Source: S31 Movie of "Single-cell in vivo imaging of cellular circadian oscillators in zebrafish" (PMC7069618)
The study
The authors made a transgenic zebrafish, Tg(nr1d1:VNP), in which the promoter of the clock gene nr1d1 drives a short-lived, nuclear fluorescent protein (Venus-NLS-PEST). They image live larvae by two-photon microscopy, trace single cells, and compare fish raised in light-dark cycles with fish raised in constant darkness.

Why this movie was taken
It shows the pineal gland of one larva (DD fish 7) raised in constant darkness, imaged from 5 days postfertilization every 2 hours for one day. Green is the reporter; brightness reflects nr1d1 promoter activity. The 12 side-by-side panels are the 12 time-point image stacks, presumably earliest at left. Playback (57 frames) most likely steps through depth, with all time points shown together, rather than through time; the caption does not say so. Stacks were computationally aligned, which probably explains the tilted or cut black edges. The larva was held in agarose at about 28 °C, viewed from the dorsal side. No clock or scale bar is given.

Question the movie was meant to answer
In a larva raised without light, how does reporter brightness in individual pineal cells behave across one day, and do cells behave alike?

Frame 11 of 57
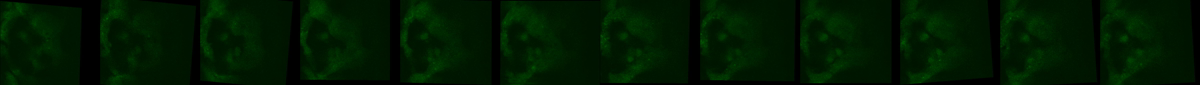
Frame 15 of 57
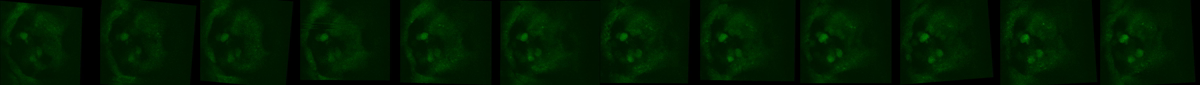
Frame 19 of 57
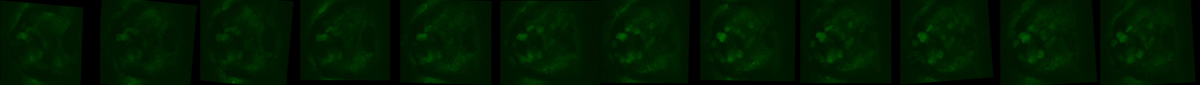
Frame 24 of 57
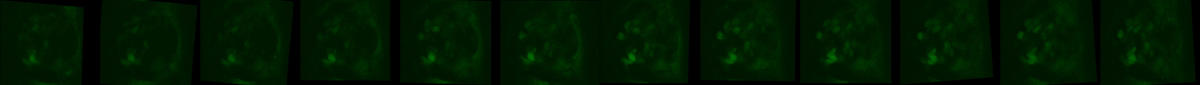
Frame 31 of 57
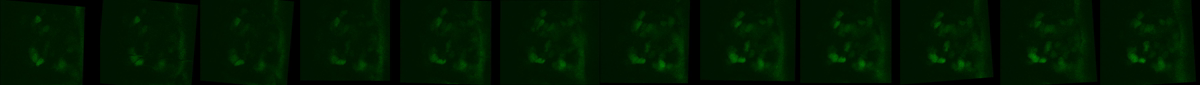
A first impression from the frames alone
Pineal cells raised without light share one slow rise instead of scattering in phase. Scattered central nuclei, the lower bent row, the second group and the upper lobed cluster are all weaker in panels 2-4 and stronger in about panels 8-11. My earlier matching of 32 nuclei found 31 brightening from the early trough. Independent strong clocks, never set by light, should peak at many times of day, so this coherence is unexpected. Possible causes are a developmental increase in nr1d1 expression, a weak shared clock set by temperature, maternal or handling cues, coupling between pineal cells, or induction by repeated imaging. The surrounding tissue rim does not brighten in parallel, which argues against a gain change.

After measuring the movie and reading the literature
Many dark-raised pineal cells brighten together, probably maturing
In one fish larva raised without light, the 11 pineal gland cells that could be followed cleanly all brightened during one day, but cells across the whole gland were less uniform; maturation, already described in the source paper, is the likeliest but untested reason.

A larva that has never seen light poses a clean question: do its pineal clock cells tick out of step, or hardly at all? The first reader saw a third thing, a slow brightening shared by nearly every cell. That holds only in part.

Against it: when every detectable site in the gland was measured, without selecting clean tracks, only 49/87, 64/86 and 60/96 were brighter late than early, depending on the seed panel. These counts include faint, crowded and imperfectly registered nuclei, so they understate a real effect, but they do not support 'nearly all'. In favour: all 11 nuclei that could be linked through every panel brightened, by a median factor of 1.67. They are a minority of the 52 cells the authors traced. Gain is unlikely to be the cause here: black level and skin rim were flat and the noise slope did not rise.

Clean nuclei also rose in three other dark-raised fish (13/14, 13/14, 7/7). The whole-gland test repeated weakly in one, failed in another whose brightness drops abruptly early in the series, and was not run in the third. The light-dark fish peaks near hour 13 and falls, although a simple late-versus-early count does not set it apart.

Does agreement mean a shared clock? Not by itself. The fitted phases agree, but a plain ramp fitted with a 24-hour cosine must 'peak' at 18.0 h, and the dark fish give 17.2-18.5 h. The main fish follows a sigmoid. DD5, however, fits a cosine better than a ramp or a sigmoid and ends about where it began, which counts against a purely developmental reading. All two-hour series began at the same hour after mounting, so handling and time of day are confounded.

The source paper already gives the main conclusion: oscillation in darkness is dampened rather than desynchronised, and the developmental trend persists. Fig 5B shows the rise over days; Fig 5I shows these fish on a scale that flattens it. A reviewer said many dark-raised cells seem rhythmic; the authors answered that scale misled, and that a trend appears only over multiple days. The movie suggests a change is visible within one day, at least in clean nuclei. Whole-larva per1b recordings in darkness also show development-linked change without overt rhythm (PMC3984786).

Verdict: real in cleanly tracked nuclei, unproven for the gland. Light-independent maturation is the likeliest cause (about 60%) but untested, and it is in the source paper. What remains new is the within-day shape, with a weak aligned rhythm possible (about 10%).

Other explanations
1. Weak shared daily modulation, alone or on a trend, about 20%. For: DD5 model fit above; detrended mean courses of the three 2-h DD fish correlate 0.56-0.84. Against: DD7 fits a sigmoid as well as trend plus cosine (-60.6 against -58.3); only one day; all 2-h series share a start hour. 2. Recovery from MS-222/mounting or response to repeated imaging, about 15%. For: early dip in DD5 and DD7, common start. Against as the whole cause: fish freed between 12-h sessions also brighten; for the within-day shape it is untested. 3. Gain, focus, registration or selection of clear nuclei, about 5% as the whole cause in the main movie (flat rim, unchanged noise slope), but it surely shapes the counts; abrupt steps are present in S30 and S32. 4. Temperature or maternal cue: not testable; chamber 28 +/- 0.5 C; temperature cycles can entrain dark-raised larvae (PMC3984786). 5. Strong clocks at scattered phases: not seen in clean nuclei; phases of the rest are not resolved by my tracking.

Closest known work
Nearest: PMC7069618 (source, opened): same fish, same two conclusions (a developmental rise, no scattered oscillation). Left as new: only the within-day shape and its possible weak modulation. PMC3984786 (opened passages): per1b-luc larvae raised in DD show no significant oscillation, yet expression is 'not constant', with peaks at 2 and about 4-5 dpf ascribed to development; whole larvae, another gene. PMC546037 (opened passages): per3-luc, light-dependent onset of rhythm; whole larvae. PMC4009245 (review, opened passages): opposite view, that dark-raised cells oscillate asynchronously and light synchronises them. PMC4492954 (opened passages): DD larvae arrhythmic in locomotion; effect of lighting on clock genes. Dekens and Ziv papers not opened, known only through the source and the review.

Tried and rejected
Loose local-maximum tracker: noisy in DD but recovered the LD phase (R 0.81, 12.7 h). Whole-gland affine test: recovered the LD course (0.8 to 1.17 to 0.9), so it detects a known signal, but registration residuals of 1.1-2.0 px and faint seeds dilute it in DD. R as evidence of a shared clock: rejected, a ramp gives an 18-h peak. Right-edge tissue control: field edge cuts it differently in each panel. Automatic non-nuclear mask: includes gland interior. Steps in S30 and S32: not read as biology.

